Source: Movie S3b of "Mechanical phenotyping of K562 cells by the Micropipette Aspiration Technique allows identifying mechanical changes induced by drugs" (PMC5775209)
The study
The authors use micropipette aspiration to measure the mechanical behaviour of suspended human K562 erythroleukemic cells, with or without exposure for various times to OTC, a veterinary formulation of the antibiotic oxytetracycline. Earlier work had reported that OTC is toxic to these cells.

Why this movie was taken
It is one of two example movies (S3a and S3b) of a cell exposed to OTC for 16 h and then subjected to a constant negative pressure of 30 Pa. A single cell is held at the mouth of a glass micropipette; the cell body is outside, at the left, and the pipette extends to the right. The part of the cell drawn into the pipette is called the protrusion. Imaging is transmitted-light differential interference contrast (DIC), with no fluorescent marker. One image was taken per second and playback is accelerated; there are 233 frames. No clock or scale bar is visible; pipettes in the study had internal diameters of about 5–10 µm.

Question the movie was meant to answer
How does the position of the cell protrusion inside the pipette behave over time under constant suction after OTC exposure?

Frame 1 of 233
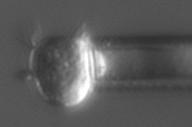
A K562 cell, a leukemic blood-cell precursor that normally lives in suspension, is being held by weak suction at the mouth of a glass pipette. Its mechanics come mainly from the cortex, a thin actin and myosin II network bound beneath the membrane, which pulls the cell round and resists deformation, while the cytoplasm and large nucleus add viscous and elastic resistance. Membrane folds usually provide spare surface.

The constant 30 Pa load tests how these parts respond. A passive viscoelastic cell should bulge quickly and then creep inward or settle, whereas retraction against steady suction would suggest active contraction or cortical repair. After 16 h in OTC, the question is whether the toxic exposure has altered that behaviour.

For now, the cortex is holding most of the cell outside. The body remains rounded with granular cytoplasm, and only a smooth cap has entered, shorter than the pipette's inner radius and not yet a full hemisphere, so curved cortical tension can still balance suction. Small projections or blebs on the far surface may be spare membrane or local cortical weakness. The cap shows no obvious detached bleb, but DIC cannot reveal actin, and one frame cannot show whether the protrusion is advancing, stable or retracting.

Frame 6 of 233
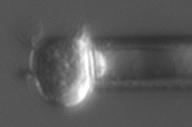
The cell is holding its position against the suction: over these five seconds the protrusion stays a shallow cap, and any advance of its tip is too small to separate from frame-to-frame flicker. A fast elastic bulge is therefore not under way. Either it finished before recording began, or 30 Pa is nearly balanced by cortical tension across the curved cap, leaving only creep too slow to detect in so short a time. Steady position alone cannot distinguish a passive balance from active myosin pulling.

The interior is less still. Cytoplasmic granules shift slightly without streaming toward the pipette, which fits local thermal or motor-driven jostling rather than bulk flow into the protrusion. On the far side, the faint, thin projection from the cell surface changes its bend while its base stays put, so it is probably a flexible membrane extension swaying in the medium, more like a filament than a rounded bleb.

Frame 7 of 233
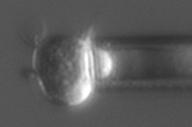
The cell yields abruptly: within one second its protrusion lengthens by roughly half, from a shallow cap to nearly a hemisphere, while the pipette stays put. A jump this fast fits the elastic part of a viscoelastic response, with the cortex stretching and spare membrane folds probably unfolding faster than actin could be substantially remodelled. The smooth, broad tip gives no sign of a separate bleb, although DIC cannot show whether cortex still lines the membrane.

The far edge, its thin projections and the granules also move toward the pipette, and the shoulders settle closer to its mouth. The far edge moves more than the small volume entering the pipette would require, so the whole cell is probably also seating more firmly.

The abrupt onset suggests that suction has just been raised to the test load, so my earlier reading of a near balance at 30 Pa was probably wrong; the quiet seconds may have been at a weaker holding pressure.

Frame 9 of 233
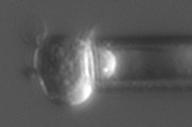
The cell keeps yielding, but more slowly: after lengthening by about half in one second, the protrusion gains about a quarter over the next two, and the second step is only a little over half the first. This fits an elastic jump giving way to viscous creep, as cytoplasm is squeezed through the mouth and the cortex stretches and slips, though a pressure still settling could look similar.

The tip is now clearly more than one pipette radius inside. Once a cap is hemispherical, its curvature cannot tighten further, so a constant cortical tension offers no extra resistance. Continued advance would then have to be limited by viscosity, elastic stiffening or new myosin tension.

A compact granule has become visible behind the tip, probably a vesicle or a surface fold. It stays nearly still in the last second while the tip advances, so the contents are probably not moving as a rigid plug. The far edge shifts slightly toward the pipette, consistent with cell material being drawn in. No retraction is visible.

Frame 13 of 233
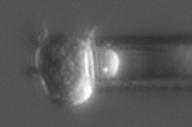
The cell is now creeping into the pipette more slowly. Its protrusion lengthens by about a sixth over four seconds, at roughly a third of the previous rate, and each one-second step is smaller than the one before, the last about half the first. This strengthens the reading of an elastic jump followed by decelerating creep: cytoplasm and cortex deform gradually, and no contractile pull has yet stopped them. The far edge of the cell moves toward the mouth by nearly half as much as the tip advances, more than the volume entering so narrow a pipette should require, so the body is probably still flattening against the mouth and seating itself.

The granule stays fixed relative to the glass while the tip moves away, widening the gap between them. A vesicle carried freely by the inflow should advance, so it is more likely held in a surface fold, anchored to slow-moving cortex, or stuck to the pipette wall. The advancing cap remains broad and smooth, with no distinct bleb neck, so whole-front creep is favoured over local membrane detachment, though DIC cannot exclude detachment.

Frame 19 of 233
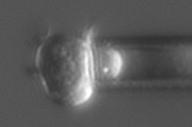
The cell is still giving way, but its creep is slowing: the protrusion lengthens by only about a tenth over six seconds, at little more than half the pace of the previous interval, with no retraction beyond flicker. Because the tip is already past the hemispherical stage, changing cap curvature cannot explain this. A simple liquid under constant cortical tension should keep flowing at a nearly steady rate, so an additional resistance is probably building. The cortical network may be stretching taut as its slack runs out, or slower parts of the cytoskeleton may be taking up load; friction with the glass could add to it. Myosin recruitment is possible, but slowing alone does not demonstrate contraction.

The granule remains stationary as the cap moves farther ahead, strengthening the idea that it is anchored or stuck rather than floating in the inflow. The tip stays smooth, while the far edge barely moves, as expected for so little extra volume drawn in.

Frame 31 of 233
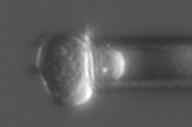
The cell is still creeping into the pipette, and still slowing: its protrusion gains about an eighth of its length over twelve seconds, so the pace has fallen by roughly another third, without a clear stop or reversal. Since the jump, length has grown roughly as the fifth root of time, nearly the same curve as in an untreated K562 cell from this study. Such power-law creep is general in cells, with exponents of 0.1–0.5 (PMC8523554), and probably reflects cytoskeletal elements that yield over many different times. The slowing therefore needs neither new contraction nor an effect of OTC.

The granule no longer stays fixed: it drifts slightly back toward the mouth while the tip advances. That weakens my idea that it is stuck to the glass. It may be riding on cortex pulled rearward by myosin, or carried by a local return flow; one particle cannot decide.

At the rim, the cell's surface projection shortens while oblique ridges appear on the adjoining shoulder. Membrane folds are probably being rearranged there, although the projection may simply be tilting out of focus. The protrusion as a whole has not begun to retract.

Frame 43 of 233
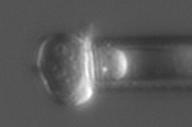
The cell is still creeping inward, with no sign of a plateau: its protrusion lengthens by roughly 8% in twelve seconds, in tiny forward steps with no reversal beyond flicker. The pace is only modestly lower than before, so the steep early slowing is giving way to a long, slow tail. That fits a cortex whose slack is largely taken up but whose actin crosslinks probably keep slipping and turning over under load, letting it flow. Any myosin pull is not yet strong enough to reverse the suction.

The granule drifts back only a trace more, then stays put, so my suggestion of rearward cortical flow loses support; anchorage to slow cortex or the glass is plausible again.

At the rim, the compact bright spot on the shoulder blurs into the neighbouring ridges, probably through rearrangement or tilting of surface folds. Granules in the body continue to rearrange without streaming inward. The far edge follows by a little less than half the tip's advance, more than the drawn-in volume alone should need, so the body is probably still changing shape against the mouth.

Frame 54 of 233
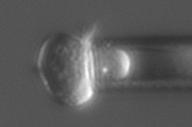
The cell has settled into nearly steady creep: its protrusion lengthens by about another 8% in eleven seconds, with no reversal, at much the same pace as in the previous interval. The continued slowing expected from simple power-law creep is therefore not evident here, and the front advances somewhat faster than that trend. Perhaps the slower elastic elements have taken up most of their load, leaving a viscous flow set by slipping actin crosslinks and cortical turnover, or cortical tension has eased a little. There is still no plateau or sign that myosin is pulling the protrusion back.

The granule keeps its place as the front moves on, so new length again appears ahead of it, favouring anchorage over free transport.

At the rim, the surface projection extends again and leans along the pipette's outside while the adjoining shoulder sinks slightly. It is more likely flexible membrane tilting back into focus than newly assembled structure, which weakens the case for its earlier shortening having fed the protrusion.

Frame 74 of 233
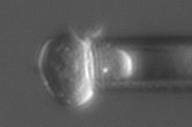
The cell's inward creep dies away and stalls, so the near-steady flow I inferred earlier was only temporary. The protrusion lengthens by about 7–8% over twenty seconds, nearly all in the first fifteen, and its tip then holds within flicker. Under constant suction, resistance has therefore caught up with the load, probably through a taut cortex, wall friction or newly recruited myosin. The untreated K562 cell filmed in this study was still advancing at this time after loading, so the stall is where this cell departs from ordinary creep. Without retraction, the pause does not yet demonstrate contraction.

The cap becomes lopsided, one flank leading while the other lags, which suggests uneven cortical tension or wall adhesion. The granule edges forward slightly, less than the tip, then stops with it; this argues against firm attachment to glass and fits coupling to slow-moving cortex.

At the rim, the existing projection bends away while a second thin extension becomes distinct on the body side. It may be an actin-supported protrusion or a fold rotating into focus; DIC cannot tell which.

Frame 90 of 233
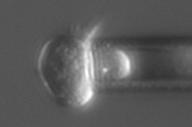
The cell has stopped giving way and begins to pull back against the suction. Its protrusion holds still for only the first four or five seconds, then shortens by about 5%, slowly at first and fastest in the last few seconds. A passive viscoelastic body under constant load can stall but should not reverse, so active tension is now the better explanation: probably myosin II pulling on a stretched or newly reinforced actin cortex. The authors report that in K562 cells behaving like this one, the myosin II inhibitor blebbistatin turns such reversals into continuous growth of the protrusion. DIC cannot show myosin here, and a gradual pressure drop could also draw the tip back.

The granule slips back toward the mouth much less than the tip, so most of the shortening lies ahead of it. This suggests that the front contracts rather than the whole protrusion sliding out. The cap is still lopsided, with the same flank leading.

At the rim, the second thin extension fades while the first straightens, so both are probably flexible and moving through focus.

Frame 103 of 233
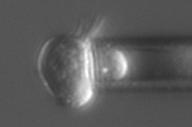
The cell keeps pulling back against the suction: its protrusion shortens by about another 9% over thirteen seconds, in small, fairly even steps without a pause or renewed advance. This strengthens the case for active contraction. A single pressure drop should cause a fast recoil that fades, whereas a withdrawal that gathers speed slowly and then holds its pace fits sustained cortical tension, probably from myosin II. The far edge of the body also stays put, so the cell is not easing off the mouth as it might if suction were failing. A slowly drifting pressure could still imitate it.

The granule stays in place while the tip draws closer, so nearly all the shortening lies ahead of it. The protrusion is therefore not sliding out as a rigid plug; the front is contracting while the base stays held, perhaps by wall friction or slow cortex. The leading flank is drawn in more than the other, making the cap more symmetric, as expected if tension is evening out across it.

At the rim, the thin body-side extensions reappear while the main one blurs, which again suggests flexible membrane moving through focus.

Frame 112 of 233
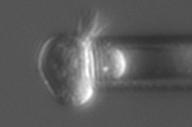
The cell keeps reeling its protrusion in against the suction, with little sign of tiring: the tip retreats by roughly another 6% of the protrusion's length in nine seconds, in small steps at nearly the same pace as before. In about thirty-five seconds it has given back all the length gained by creep since about frame 36. Under a constant load that viscous creep should not undo itself, so this strengthens the case for sustained contraction, probably by myosin II on cortical actin, although a drifting pressure is still not excluded. The far edge does not move outward, so the body remains seated.

The granule holds its place along the pipette, perhaps edging forward, while the cap closes on it. Shortening therefore remains concentrated at the front, as expected if the cap cortex contracts over a base held by friction.

At the rim, the main projection swings upright and resolves into two strands. It was probably a cluster of flexible extensions all along, rather than one that has newly branched.

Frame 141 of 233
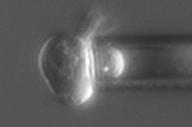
The cell's pull-back slows, comes to rest and just begins to turn: its protrusion shortens by another 5% or so, nearly all in the first ten to fifteen seconds, lies at its shortest at about frames 130–136, and by frame 141 has edged forward by a little over 1%. Since the stall it has given up about a quarter of its length. Active tension and suction were probably close to balance for a few seconds, and the balance is now tipping back toward suction. A contraction by myosin II that has peaked would do this, but so would recoil fading after a pressure change, so the slowing alone cannot separate them.

The granule edges slightly forward while the tip retreats, so the two converge. The front is still shortening over a base that is not being withdrawn. The far edge has not moved outward over the whole pull-back, so the body has stayed seated.

Outside, the body's contour bulges a little more beside the rim, perhaps from returned cytoplasm or a slight roll. The projections fan out, blur and regather, consistent with flexible strands moving through focus.

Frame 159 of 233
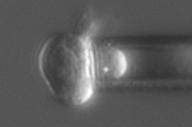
The cell gives way again: after its brief rest the protrusion creeps back into the pipette, lengthening by roughly 9% over eighteen seconds in small steps without a pause. That regains about a third of the length lost during the pull-back, at about two-thirds the pace of the earlier slow creep. Cortical tension has probably eased as myosin II detached or stretched actin turned over, letting suction win. A single pressure drop cannot explain both retreat and renewed advance, so a cycle of contraction and relaxation is now more plausible, although fluctuating pressure could mimic it.

The granule stays put along the pipette while the tip leaves it behind, so the front is again what deforms, over a base that is held. The cap remains smooth and leans slightly, now led by the flank that lagged at the first stall. This lean was already present when the protrusion was shortest, so it is probably left by the retreat rather than a new local yielding, and there is no distinct bleb. At the rim, the flexible projections swing more upright and blur, probably leaving focus.

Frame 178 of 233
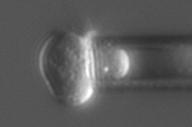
The cell is still yielding, at nearly the same pace: its protrusion lengthens by about another 8% in nineteen seconds, in small forward steps with no retreat beyond flicker. Roughly two-thirds of the length lost in the pull-back has now been regained. This second advance lacks the fast jump of the first loading, so slow relaxation of cortical tension, probably through myosin II release and actin turnover, fits better than a sudden suction rise or membrane tearing free; gradual pressure drift remains possible.

The granule stays put as the gap to the tip widens, so the front still supplies the new length. The cap keeps much the same slight lean as it advances, so its two flanks are yielding at about the same rate.

At the rim, the diffuse projection shortens steadily to a stub, and the body's oblique ridge gives way to scattered granules. Surface folds may be feeding membrane inward, but a slight roll through focus could explain both.

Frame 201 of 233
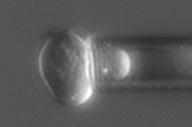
The cell's second yielding is nearly exhausted: its protrusion lengthens by only about 3–4% in 23 seconds, about a third of the previous pace, mostly in a small early step followed by a hold and slight late creep. Resistance is probably catching up with suction again, by stretched cortical actin taking up load or by myosin II tension rebuilding. The resemblance to the first stall fits a contraction–relaxation cycle, but without retraction a new contraction is not shown.

The granule, steady at first, drifts slightly toward the mouth and sideways over the last ten seconds or so while the tip edges forward. This revives rearward cortical flow as a possibility. The far edge of the body also moves slightly outward, the wrong way for a cell feeding its protrusion, so a slight roll of the whole cell probably contributes to the granule's drift.

At the rim, the stub fades as the oblique shoulder ridge reappears beside it, weakening my suggestion that surface folds had been fed inward.

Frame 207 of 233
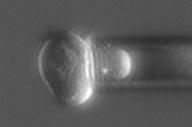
The cell has not finished yielding: its protrusion lengthens by roughly 2–3% in six seconds in tiny forward steps, close to the pace of the second advance before it slowed. My reading at frame 201 that this yielding was nearly exhausted was therefore premature, and the hold was probably a brief pause rather than the start of another contraction. Slow creep with pauses fits a cortex whose actin crosslinks slip intermittently under load, or myosin II tension hovering near the level needed to balance suction. The total gain is small enough that a slight pressure fluctuation could also explain it.

The granule stays nearly in place, with at most a trace of drift toward the mouth, so rearward cortical flow gains little support. New length still appears ahead of it, beneath a smooth, broad cap with no bleb neck. In the body, granules rearrange without streaming inward, and the far edge does not follow, as expected for so little volume.

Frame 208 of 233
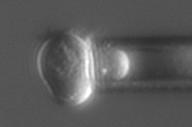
The cell recoils abruptly: within one second its protrusion shortens by roughly 5%, reversing the slow advance of the previous seconds. The earlier pull-back needed about seven seconds for a similar loss even at its fastest, so newly recruited myosin II is an unlikely cause. Elastic recoil of stretched cortex after a sudden drop in suction fits better.

The rest of the cell supports this. The far edge and the lower shoulder shift away from the pipette while its mouth stays nearly fixed, and the far edge moves more than the small returned volume would require; in the slow pull-back it had not moved outward overall. The whole body is probably easing off its seat, the mirror image of the jump at frame 7, though smaller. Suction may therefore have been lowered at the end of the test, although nothing in the frame reports pressure.

The granule slips toward the mouth by less than half as much as the tip, so the base remains partly held while the cap springs back.

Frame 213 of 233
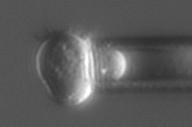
The cell keeps recoiling, but ever more slowly: after the sudden loss at frame 208, its protrusion shortens by roughly another 10% in five seconds, with more than half of that in the first two. A fast recoil followed by slowing withdrawal is how a viscoelastic cortex and cytoplasm recover when load is lowered, with stretched actin springing back first and viscous drag delaying the rest. This strengthens the case for a drop in suction, so this retreat should probably not be counted as behaviour under constant load. The earlier pull-back began gradually and ran at a steady pace, so it still fits myosin II contraction better than this one does.

The far edge keeps shifting outward, by more than a third of the tip's withdrawal and more than the returned volume alone should need, so the body is probably still easing off the mouth, though far more slowly than in the first jump. The granule slips toward the mouth much less than the tip, leaving the base partly held by friction or slow cortex as the cap closes on it.

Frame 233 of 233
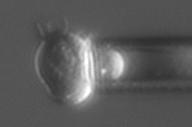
The cell's recoil dies out and it settles at a new balance: its protrusion shortens by another 7% or so, more than half of it in the first five or six seconds, then holds within flicker over the last seven or so. This decaying approach fits viscoelastic recovery after a drop in load. The protrusion nevertheless stays far longer than the initial cap, so suction probably fell only partly, or slipped actin crosslinks left lasting deformation.

The granule holds still as the tip closes on it, so the front again does the shortening. Thin flexible strands become distinct on the far side, and the far edge keeps moving outward as the body rounds up and perhaps rolls a little.

Overall, the protrusion jumped in, crept, retreated and advanced again before the final recoil. The middle cycle is the best evidence for active cortical tension. The movie itself shows neither myosin II nor pressure, but the authors report that blebbistatin turns such oscillations into continuous growth, which makes myosin II the probable motor. One cell cannot show that OTC is the cause.

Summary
A suspended K562 cell resists suction mainly with its actin–myosin cortex, while cytoplasmic viscosity slows its deformation. The protrusion was a shallow cap for about 6 s, then jumped inward within one second (frame 7), probably as suction was raised to the test load and the cortex stretched elastically. It then crept, growing roughly as the fifth root of time, much like an untreated K562 cell filmed in the same study, until it stalled at about 70–78 s. It then shortened by about a quarter over some 55 s, rested only a few seconds (about 130–136 s), and advanced again until frame 207, to within about 5% of its earlier maximum. Tension building in the front cortex, probably through myosin II, followed by relaxation would explain this cycle. The authors report that blebbistatin, which inhibits myosin II, converts such oscillations into continuous growth, although this movie shows neither protein. At frame 208 the protrusion recoiled within one second while the body eased off the mouth, then settled by about 226 s. That decaying recoil fits a drop in suction better than contraction. The protrusion stayed much longer than the initial cap.

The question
The movie answers how the position behaves, but only in part why. The protrusion does not simply advance to a plateau: it jumps (frame 7), creeps with slowing (to about 70), retreats (about 79–130), and advances again (about 136–207). A passive viscoelastic cell under truly constant suction should not produce the retreat and return, so active tension is the leading explanation. The companion cell with the same exposure (Movie S3a) also oscillates, retreating and re-advancing twice in 200 s, whereas the untreated cell in Movie S1 advances without reversal for all of its 99 s. The movie does not record pressure, so slow drift remains possible, but the body's far edge did not move outward overall during the slow retreat and moved out at once in the final recoil. The abrupt shifts at frames 7 and 208 probably mark pressure changes. With two treated cells and one untreated, these movies suggest, but cannot show, that OTC causes the oscillation.

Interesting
1. The cell is near its maximum extension twice, at about 75 s and 207 s, so its cycle lasts at least about 130 s; the cell in Movie S3a cycles in about 80 s. This could be a contraction–relaxation oscillation driven by myosin II, with a period set by actin turnover or signalling. Confidence is moderate for an active oscillation and low for what sets its period, with one incomplete cycle here. Longer recordings with logged pressure and fluorescent myosin and actin, in treated and untreated cells, would test it.

2. The granule near the mouth moves little while the tip advances and retreats, so the front changes length over a held base. This could mean a tense front cortex, or a base restrained by glass friction. Confidence is moderate for uneven deformation and low for its cause, since one particle was followed. Many cortical beads plus non-stick pipette coatings would separate these.

3. The cap leans one way at the first stall (about frames 70–90), evens out during the retreat, and then leans slightly the other way from its shortest point through the second advance. Cortical tension or wall adhesion may differ between flanks. Confidence is low, because a slight roll could mimic it. Three-dimensional imaging of labelled membrane and cortex would decide, and could detect any membrane detachment.

